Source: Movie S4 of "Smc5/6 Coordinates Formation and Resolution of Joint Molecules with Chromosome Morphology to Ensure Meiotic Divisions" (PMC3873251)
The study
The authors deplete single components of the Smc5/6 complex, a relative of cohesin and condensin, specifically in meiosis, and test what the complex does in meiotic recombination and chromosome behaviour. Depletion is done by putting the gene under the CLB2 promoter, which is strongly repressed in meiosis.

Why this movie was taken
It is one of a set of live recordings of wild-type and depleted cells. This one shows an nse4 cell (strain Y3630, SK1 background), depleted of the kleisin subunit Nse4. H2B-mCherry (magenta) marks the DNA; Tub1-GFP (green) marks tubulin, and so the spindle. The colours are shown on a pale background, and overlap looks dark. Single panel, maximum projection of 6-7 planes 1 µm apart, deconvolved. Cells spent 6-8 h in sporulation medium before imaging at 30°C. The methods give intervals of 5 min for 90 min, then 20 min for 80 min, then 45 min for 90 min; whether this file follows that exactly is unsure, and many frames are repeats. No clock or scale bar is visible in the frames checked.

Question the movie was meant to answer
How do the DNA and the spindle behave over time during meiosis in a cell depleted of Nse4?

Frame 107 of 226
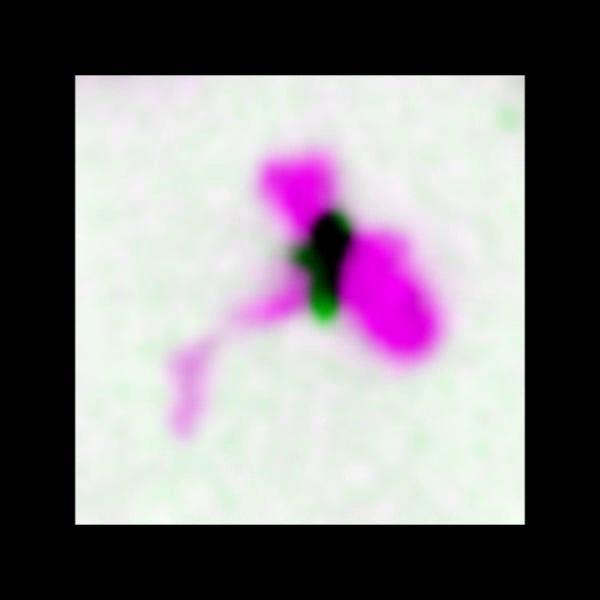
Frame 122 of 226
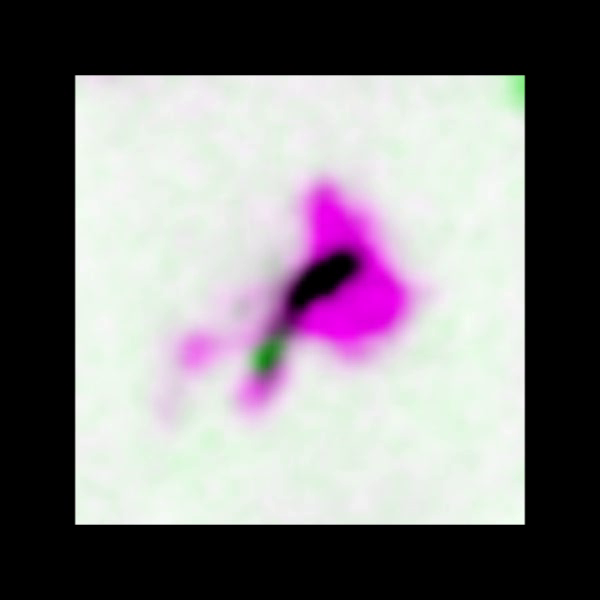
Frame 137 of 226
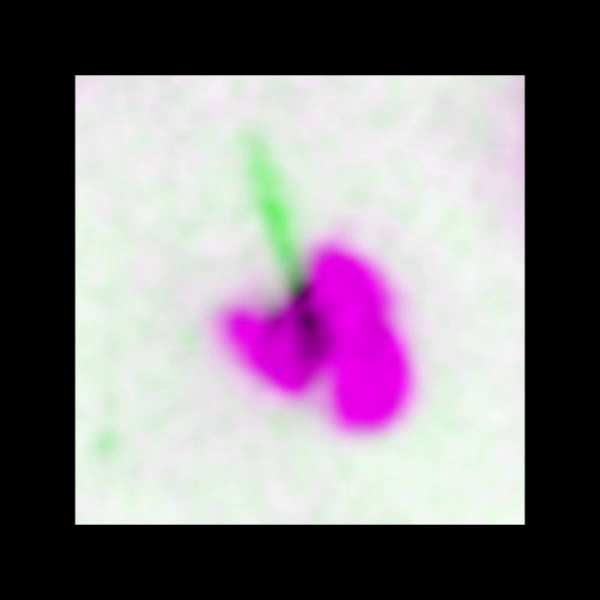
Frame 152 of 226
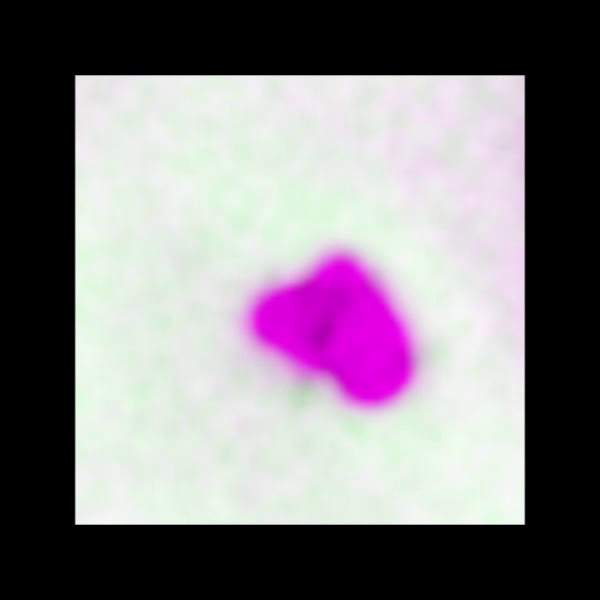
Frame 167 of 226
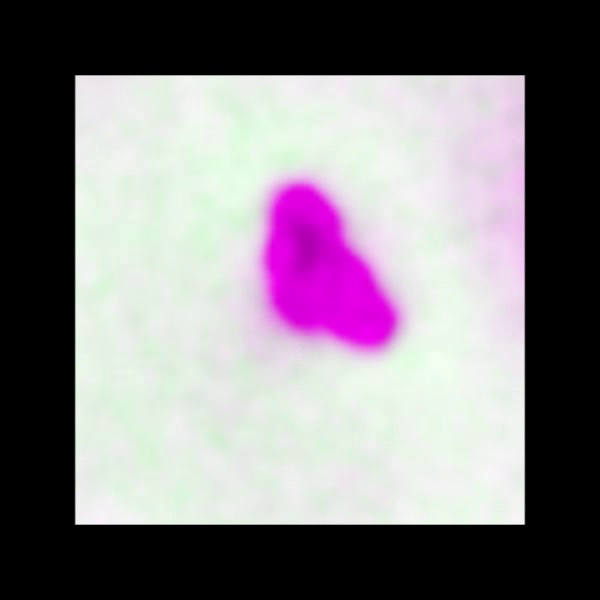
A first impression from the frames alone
DNA reaches past a spindle end in one image, then half the spindle is bare in the next. Seen: at 122 a small H2B piece surrounds and lies beyond the outer tubulin focus, with chromatin along the neck. At 137 that extension is gone and a dim, tapering bar projects from the main mass in a different direction with no detectable DNA. Inference: stretched chromatin may have recoiled into the linked mass after kinetochore release, or the other end is now extended. Known: the yeast spindle stays inside the nuclear envelope, so a bare bar implies a chromatin-free nuclear extension, which could seed an empty spore. A projecting spindle end in one Smc5-depleted companion (Movie S2) means this is not unique, but the recoil step is undescribed in the background.

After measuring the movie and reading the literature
A late spindle half with no visible DNA
In one dividing yeast cell depleted of Nse4, a thin spindle sticks out of a compacted lump of DNA for a single image, with about 40% of it showing no visible DNA, and is gone in the next image.

When chromosomes cannot come apart, a yeast spindle may still lengthen. Does this cell catch the moment when the DNA lets go? The tests that would decide are missing: no kinetochore, pole or envelope marker, 10 min or more between images, and one nse4 cell with both markers.

The two images are real and consecutive: the file holds 15 distinct images, each repeated. At frame 122 chromatin runs along the outer spindle arm and about 40 px past its end. At frame 137 a straight bar about 270 px long projects from a compact mass, roughly 40% of it outside the DNA. H2B on the exposed part is no higher than on background lines (+0.9 against -1.2, SD 1.9); the same measure finds a faint wisp at 122 (+16). By the next image the bar has gone.

DNA extension falls over these images. Its greatest radius goes 184, 125, 105 px, or 189, 156, 122 px at a lower threshold. DNA area falls only 9-11% before the bar is lost, and more in the following interval. Retraction has thus begun while a spindle is present, but its share depends on the measure.

The likeliest reading is that joined chromosomes, stretched at 122, drew back as the last meiosis II spindle neared disassembly. Against following one arm: it points differently at 137, and outline matching prefers a turn of 90-110 degrees without settling the matter. Another pole may be exposed, or centromeric DNA may remain at the pole too thin to see; a fixed undivided nucleus in Fig. 3A has such a thread. Kinetochore release and a DNA-free nuclear extension are untested.

It does not repeat in the 2 smc5 movies, which show small projecting tips or DNA still at the ends of fading spindles. Movie S7 shows pole bodies separating in nse4 but has no DNA label.

The paper holds most of the story. It states that DNA retracts into one mass as soon as spindles disassemble and shows protruding anaphase I spindles in Fig. 3A and S8. Its Fig. 2E montage omits this image. Related papers report elongating or collapsing spindles around undivided DNA, with four empty spores, and twice-divided pole bodies in undivided srs2 nuclei.

What is left as new is one live meiosis II image of a spindle half without detectable DNA. The observation stands for that cell; the recoil reading is partly supported; it is a further example of a known failure.

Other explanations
1. Centromeric DNA still reaches the bare pole but is too faint for H2B in this display (about 18%, can coexist with the above). For: the fixed undivided example in Fig. 3A has a thin thread of the magenta (taken as DNA) colour along both arms. Against: no excess above roughly 4 grey levels on average, but the movie is compressed and contrast-set. Not excluded.
2. A different spindle or pole that never held DNA is exposed at 137 (about 14%). For: meiosis II has two spindles, the tubulin looks forked at 62-97, direction changes. Against: no bare end above 23 px earlier. Not excluded.
3. Cytoplasmic microtubules (about 5%). For: dim and tapering. Against: straight and continuous with the part over the DNA; established knowledge that meiosis II pole bodies build spore membrane on their outer face. No envelope marker.
4. Focus, splice, drift or scaling artefact (about 3%). Against: both channels come from one time point, bar 67 levels against noise of about 6, and a 6-7 plane projection.

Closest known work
Nearest: PMC3873251 (source, opened): same mutant, protruding anaphase I spindles around undivided DNA, retraction, empty spores. What is left: one live meiosis II image of a bare half, omitted from its montage.
PMC3820751 (opened): smc6-56 elongates spindles without DNA segregation; nse4-mn gives one DNA mass outside four empty spores. Fixed cells.
PMC3873250 (opened): in smc6-56, anaphase I and II spindles, unable to separate chromatin, ultimately collapse; one nucleus outside four empty spores. Fixed cells.
PMC6823294 (srs2, opened): SPBs divide twice in an undivided nucleus and sister centromeres often separate. No bare spindle followed.
PMC3120815 (smc6-9, keyword passages only): undivided nuclei, no matching spindle description found.

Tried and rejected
A profile from the extremes of the whole tubulin mask caught the frame border; redone from the bar's own axis. Total H2B was not used, because up to half the DNA pixels are near saturation. Rotation matching to identify the pole was inconclusive; late images also match best after large turns (152 to 167: 140 degrees), so rotation of the cell is possible but not shown. Brightness was not compared between movies. Bare tubulin alone is not specific: the first S3 image has a 35 px bare patch at an early stage. "Most of the retraction precedes spindle loss" was dropped because it depends on the threshold and fails for area.

